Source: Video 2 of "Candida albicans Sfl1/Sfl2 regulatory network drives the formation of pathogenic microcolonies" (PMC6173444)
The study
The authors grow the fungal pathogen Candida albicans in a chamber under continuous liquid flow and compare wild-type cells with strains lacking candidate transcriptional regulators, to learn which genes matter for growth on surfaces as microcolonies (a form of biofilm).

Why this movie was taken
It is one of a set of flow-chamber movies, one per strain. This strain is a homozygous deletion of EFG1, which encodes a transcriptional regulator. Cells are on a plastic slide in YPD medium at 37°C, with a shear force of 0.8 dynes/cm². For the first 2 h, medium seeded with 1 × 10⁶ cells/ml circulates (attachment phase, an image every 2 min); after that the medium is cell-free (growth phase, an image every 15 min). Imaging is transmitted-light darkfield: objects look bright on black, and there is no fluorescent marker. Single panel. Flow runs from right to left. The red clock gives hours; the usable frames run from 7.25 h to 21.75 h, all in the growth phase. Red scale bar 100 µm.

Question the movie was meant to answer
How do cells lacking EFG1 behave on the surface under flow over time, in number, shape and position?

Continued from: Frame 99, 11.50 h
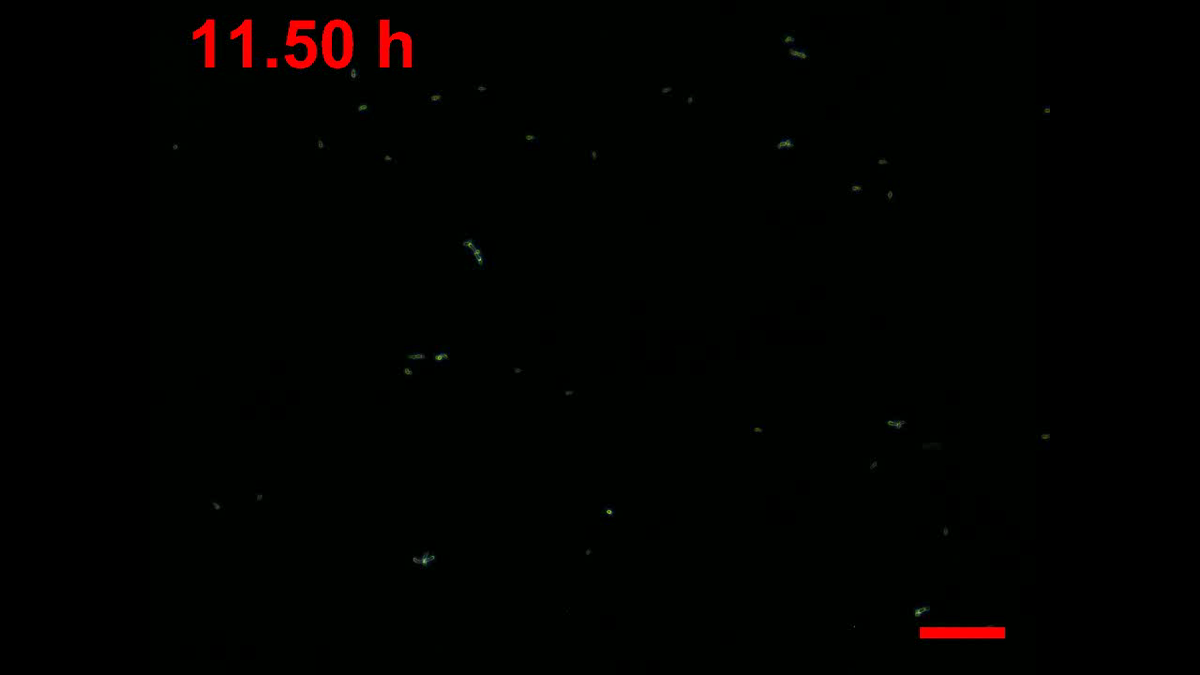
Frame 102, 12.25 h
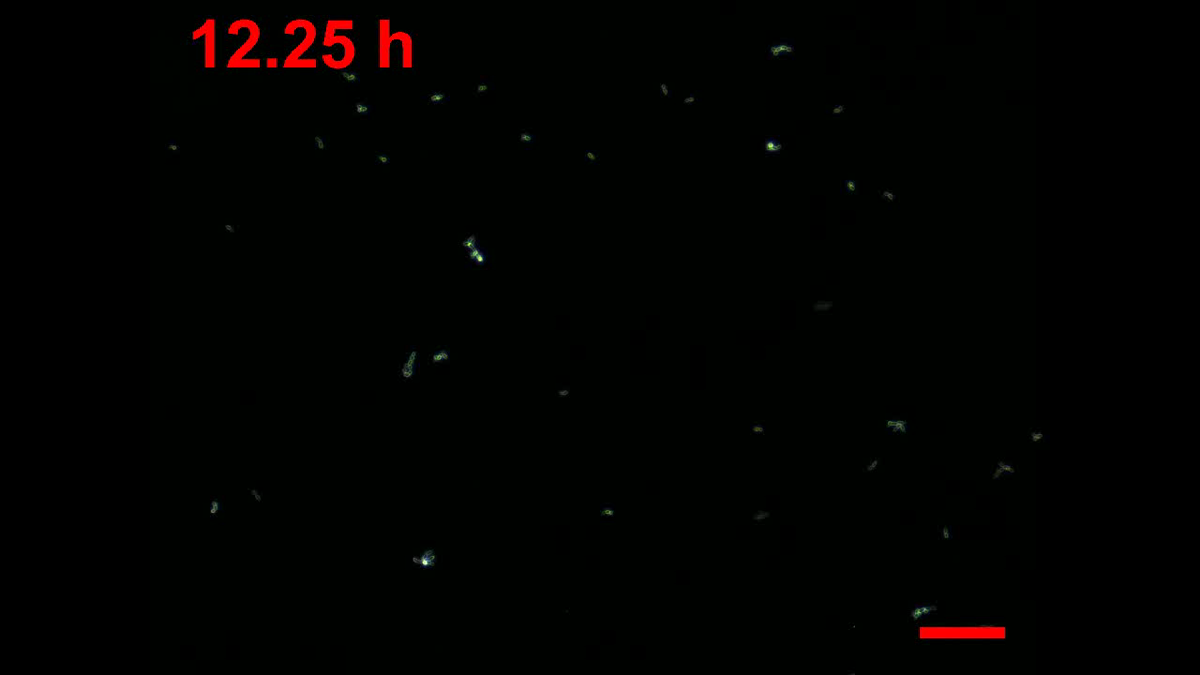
Efg1-deficient cells spend these 45 minutes growing rather than being stripped. About thirty units persist, and most of the cells that landed by 11.50 h are still near their sites, so some recaptured cells hold for at least this long between disturbances. Many now carry buds: a bright single cell becomes a pair, several pairs gain a third lobe, and the tilted chain and the bright downstream clump add cells. Growth remains yeast-like.

The grip nevertheless slips. Several units creep 5-20 µm downstream while others nearby stay put, which argues against image drift and suggests adhesive bonds that break and re-form. One cell slides about 15 µm by 12.00 h and is gone by 12.25 h, so creep may precede release. After 12.00 h a flow-aligned chain also swings across the flow to meet its budded neighbour, making one larger group without division.

A branched chain appears upstream by 11.75 h, within one interval, so it was probably captured intact. Two faint units may be in transit or barely attached.

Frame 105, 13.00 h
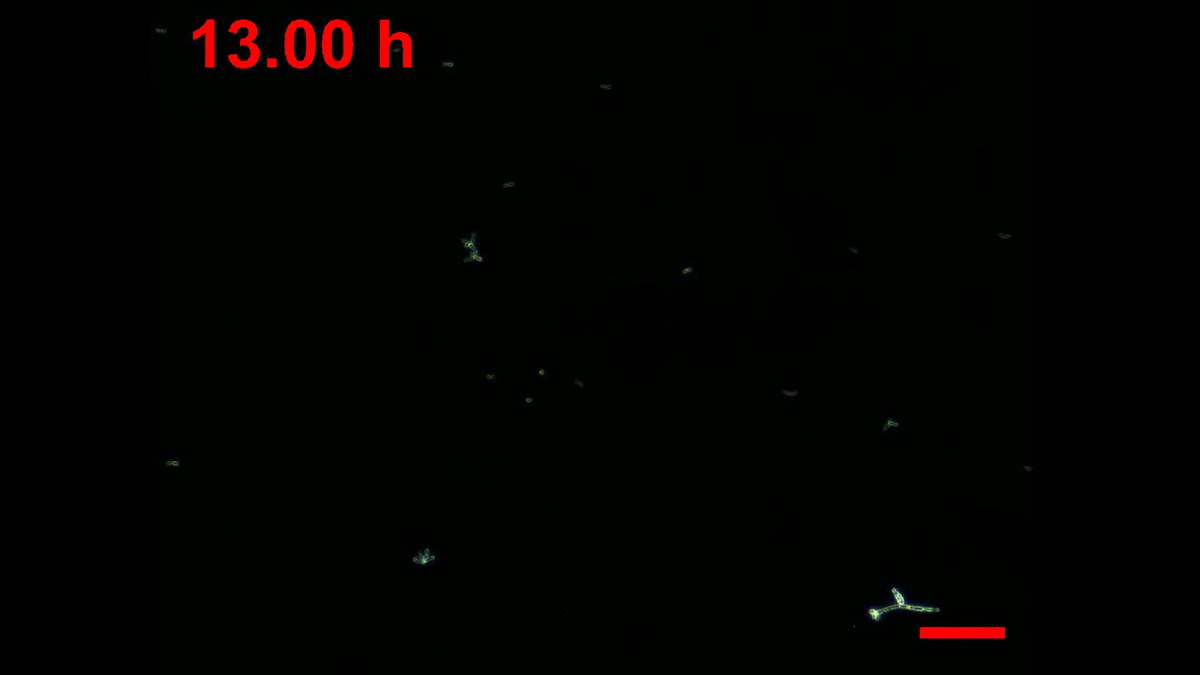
Efg1-deficient cells bud and slip through 12.75 h, then suffer another abrupt exchange: by 13.00 h about thirty units have become about seventeen, only three at clearly older sites. Nearly all the 11.50 h recaptures are gone. The central and lower downstream clumps and one upstream branched group stay put, but trimmed, again suggesting a few gripping cells lose their outer daughters. Before the loss, several tilted units swing into line with the flow; one vanishes by 12.75 h, supporting pivoting as a sign of weakening grip. Both faint units seen at 12.25 h left by 12.50 h, consistent with transit or feeble contact.

Most units at 13.00 h are newcomers, including a branched filament about 80 µm long where a short chain sat. Growth could not make it in 15 minutes, so it probably arrived intact. Its end-to-end shape looks pseudohyphal, though a true hypha or a dead fragment cannot be excluded. Filaments are not foreign to this strain: before the 7.25 h loss a few slender ones lengthened among the colonies, one from about 40 to about 125 µm in 3.5 h, and cells lacking Efg1 form pseudohyphae in a similar flow system [PMC6707306]. My description of growth as only yeast-like was therefore too narrow.

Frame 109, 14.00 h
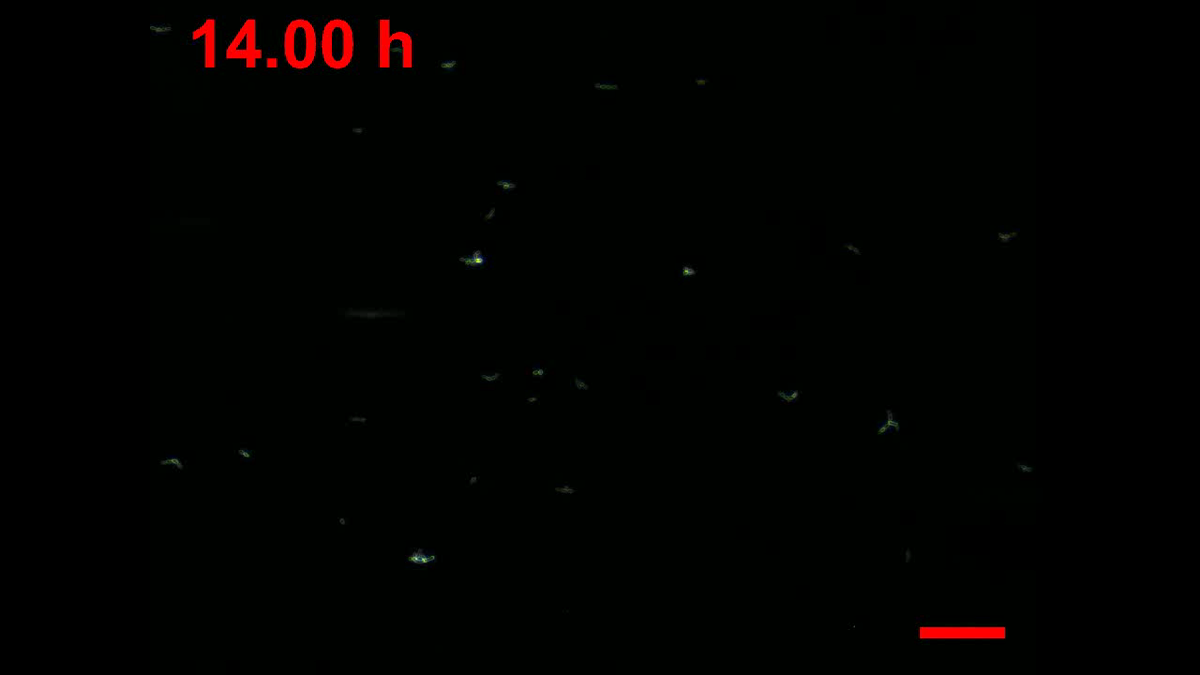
Efg1-deficient cells spend this hour mainly growing and gaining ground, with no general stripping. Nearly every small unit present at 13.00 h keeps its site, and attached units rise from about seventeen to twenty-five as single cells and pairs settle on bare plastic, mostly by 13.75 h. Pairs become three- or four-lobed, a chain near the upper edge roughly doubles in length, and the upstream branched group, now three-armed, extends each arm while staying centred on one spot. This fits roughly one doubling per hour and a fixed central anchor.

The branched filament behaves differently: it keeps the same length through 13.75 h, then vanishes whole by 14.00 h while nearby groups stay. Filaments growing on this surface earlier lengthened steadily, so this one was probably arrested or dead by the time it landed. Its separate loss points to local failure of adhesion, probably under its own drag.

The central clump loses or folds down its upper arm, leaving a compact flow-aligned remnant, and the lower clump loses or folds an upright arm too. A flow-aligned streak is probably a cell or clump in transit.

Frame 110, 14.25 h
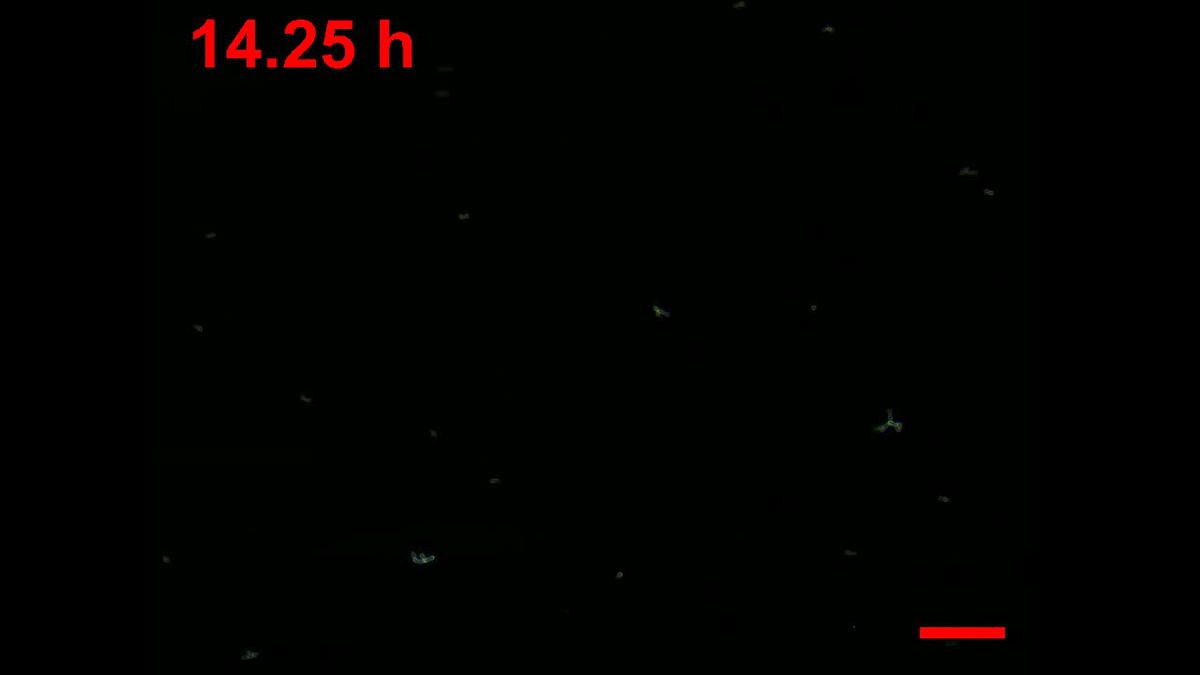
Efg1-deficient cells are almost completely exchanged in these 15 minutes: attached units slip only from about twenty-five to just over twenty, yet just two clearly remain at their old sites. Number therefore hides turnover, and an hour of holding and budding did not secure the rest. The many-celled central clump is lost along with the pairs around it. So sudden and widespread a change again fits a brief disturbance that tears off weakly bound cells while letting others from upstream touch down.

Most newcomers are single cells or pairs on bare plastic. A tilted group of several cells, too large to have budded from one cell in this time, probably arrived intact. Two blurred units may still be moving or barely attached.

The three-armed group keeps its centre and upright arm while its other arms gain cells, strengthening the case for a fixed anchor; splayed arms may also add wall contacts. The lower clump holds too, but loses or folds its upstream or downstream cells into a more curved cluster.

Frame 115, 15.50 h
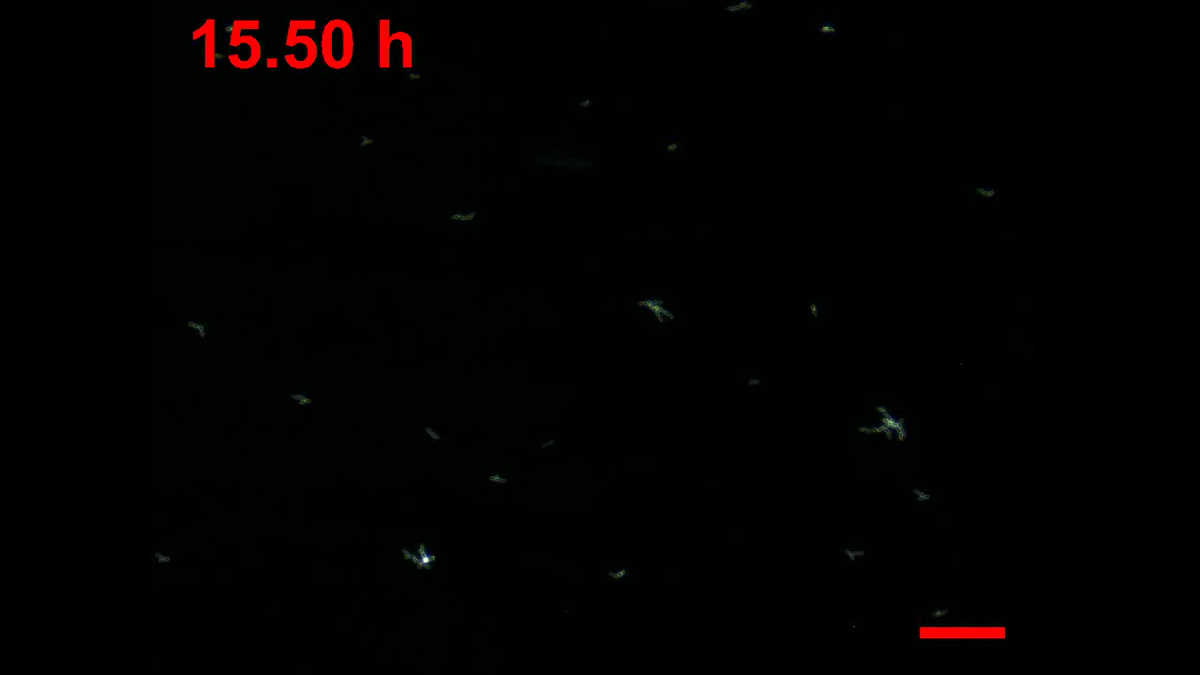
Efg1-deficient cells get 75 minutes without a general stripping, and most hold and multiply. About sixteen of the twenty or so attached units keep their place, including nearly all the recent newcomers, so recaptured cells can anchor daughters when undisturbed. Pairs become three- or four-lobed chains, the tilted central group roughly doubles its span and splays several arms, and the three-armed group thickens around its fixed centre. The lower clump sends out new arms and develops one intensely scattering spot, probably cells stacked or tilted off the plastic. I still see no clear hyphae.

Losses are now staggered: a small group upstream, one near the lower edge and a downstream chain vanish in separate intervals, suggesting local adhesive failure. That chain had lengthened and tilted across the flow before leaving, so swinging into line is not a necessary prelude to release. One pair creeps about 25 µm downstream while budding. The two blurred units left by 14.50 h, and roughly nine singles, pairs or small groups settled on bare plastic, bringing the total to about twenty-five.

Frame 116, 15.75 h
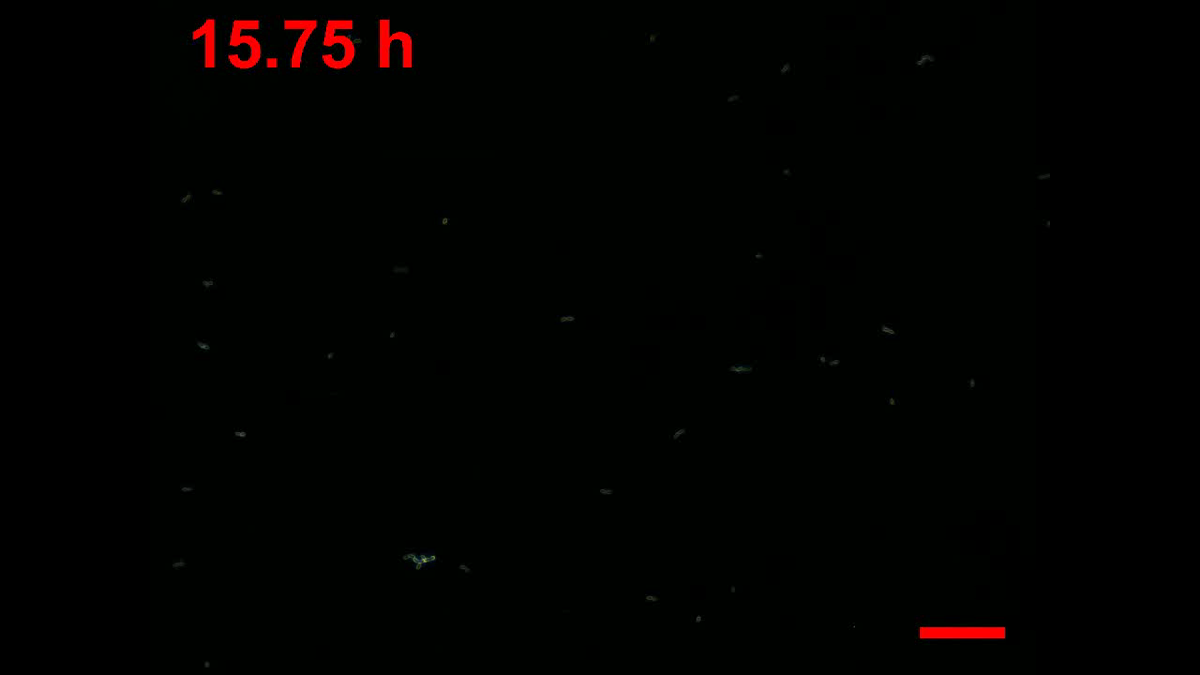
Efg1-deficient cells undergo their most complete exchange so far: attached units rise from about twenty-five to about thirty-five, yet only the lower downstream clump clearly keeps its site. Because that clump has not moved, a shift of the field cannot explain the change. A brief disturbance probably stripped nearly everything while delivering cells torn loose upstream.

The three-armed group is gone entirely, as is the large central group, so a centre that stayed fixed for hours, with arms splayed around it, did not guarantee a strong grip, contrary to my earlier suggestion. Growing drag may have overtaken the anchor. The surviving clump loses its intensely scattering cells and upright arm, leaving a lower, flow-aligned cluster; this fits shearing or folding down of cells that stood off the plastic.

Nearly all newcomers are single cells or pairs, so attached biomass probably falls even as unit number rises. One short, blurred smear may be a cell still moving.

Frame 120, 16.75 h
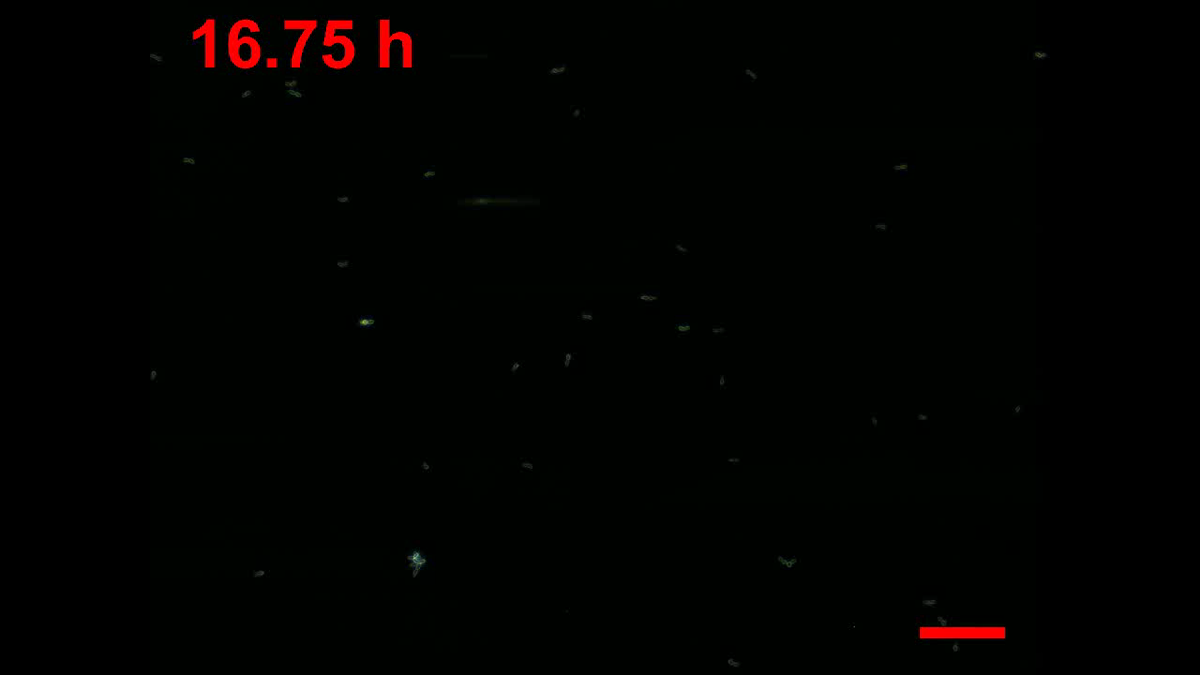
Efg1-deficient cells grow almost undisturbed for 45 minutes, then are nearly all exchanged between 16.50 and 16.75 h. Until then most units from 15.75 h keep their sites and bud: single cells become mother-bud pairs and pairs gain a third lobe. The recaptured cells are therefore alive and anchored well enough to divide. Only a lone pair near the centre clearly leaves, and the short smear is gone by 16.00 h, consistent with transit.

Then only the lower clump clearly persists. Unit number stays near thirty-five, so it again hides turnover. Most newcomers are yeast-like pairs on bare plastic, more than local budding could supply, and a streak about 100 µm long along the flow is probably a cell or clump in transit. A brief disturbance here and upstream remains the likeliest cause.

The clump loses or folds in its flow-aligned arms, becoming a compact rosette with one arm across the flow. Its core probably carries the grip, and lying along the flow is evidently not required for survival.

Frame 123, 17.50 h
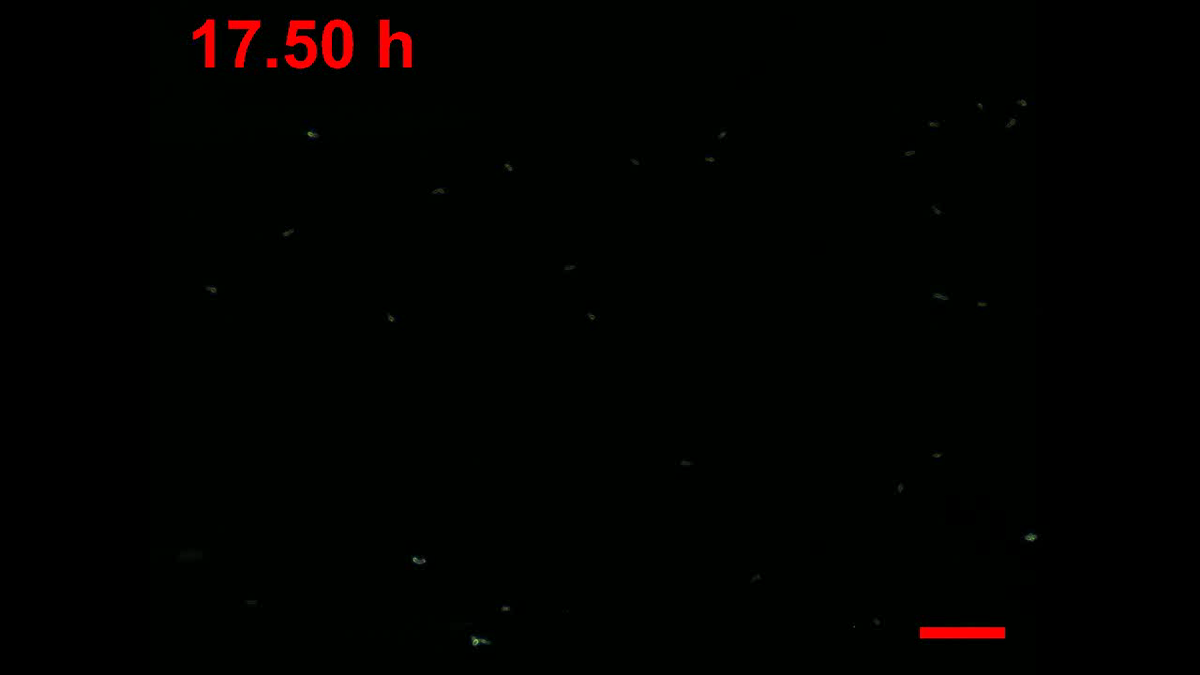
Efg1-deficient cells first fail locally, then across the surface. By 17.00 h, about ten units disappear from a band roughly 200 µm wide along the upper edge, parallel to flow, while nearly all cells beyond it stay. So bounded a loss suggests a small bubble or rolling clump swept that lane, but one pair near the band's upstream end holds, so the lost cells may simply have been the most weakly held recent arrivals.

The remaining cells bud to 17.25 h: pairs gain lobes, the V-shaped downstream-field group spreads its arms, and a bright central-left pair becomes a several-celled cluster. Few cells settle in the emptied band.

By 17.50 h almost everything is exchanged, with about thirty units, mostly single cells and pairs, on bare plastic. The long-lived lower clump collapses to a bent group of two or three cells at its site. These are probably its gripping core after outer daughters tore away, although a newcomer there cannot be excluded. A blurred patch may be a cell in transit.

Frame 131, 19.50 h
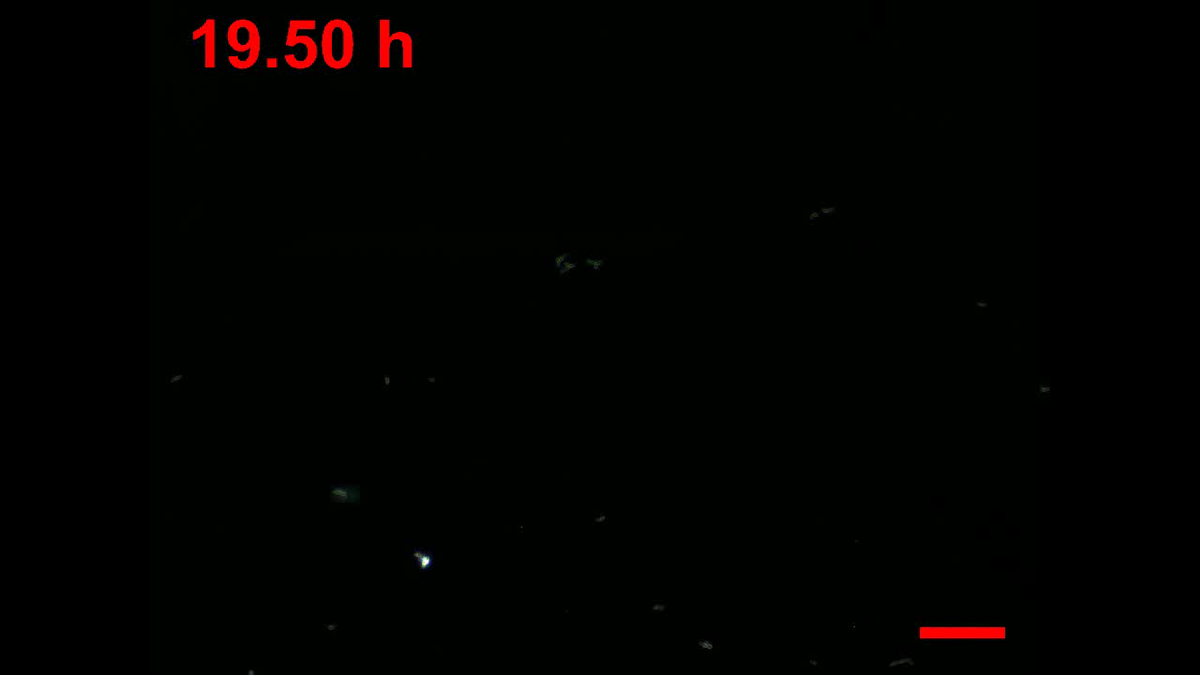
Efg1-deficient cells suffer another broad stripping, and this time capture does not replace the losses. Nearly all the roughly thirty units hold and bud to 18.00 h, but only about nine remain by 18.25 h, seven of them at old sites. A second, partial loss between 18.50 and 18.75 h removes most of the upper units and several lower ones, while a few others keep their sites. Recovery is slow, to about sixteen by 19.50 h, perhaps because few loose cells arrive from upstream.

The survivors differ. A pair near the centre endures both losses and becomes a branched group, showing that a small unit can both grip and grow. Its neighbour appears about 35 µm upstream at 19.25 h, so it is more likely a newcomer than a shed daughter. A small upstream-side unit stays put for two hours without enlarging; it may be arrested or dead, or losing its daughters.

The lower clump also holds, supporting a gripping core, and now scatters intensely, probably from stacked or tilted cells. By 19.50 h a blurred mass covers a previously small unit, perhaps a drifting clump colliding with it.

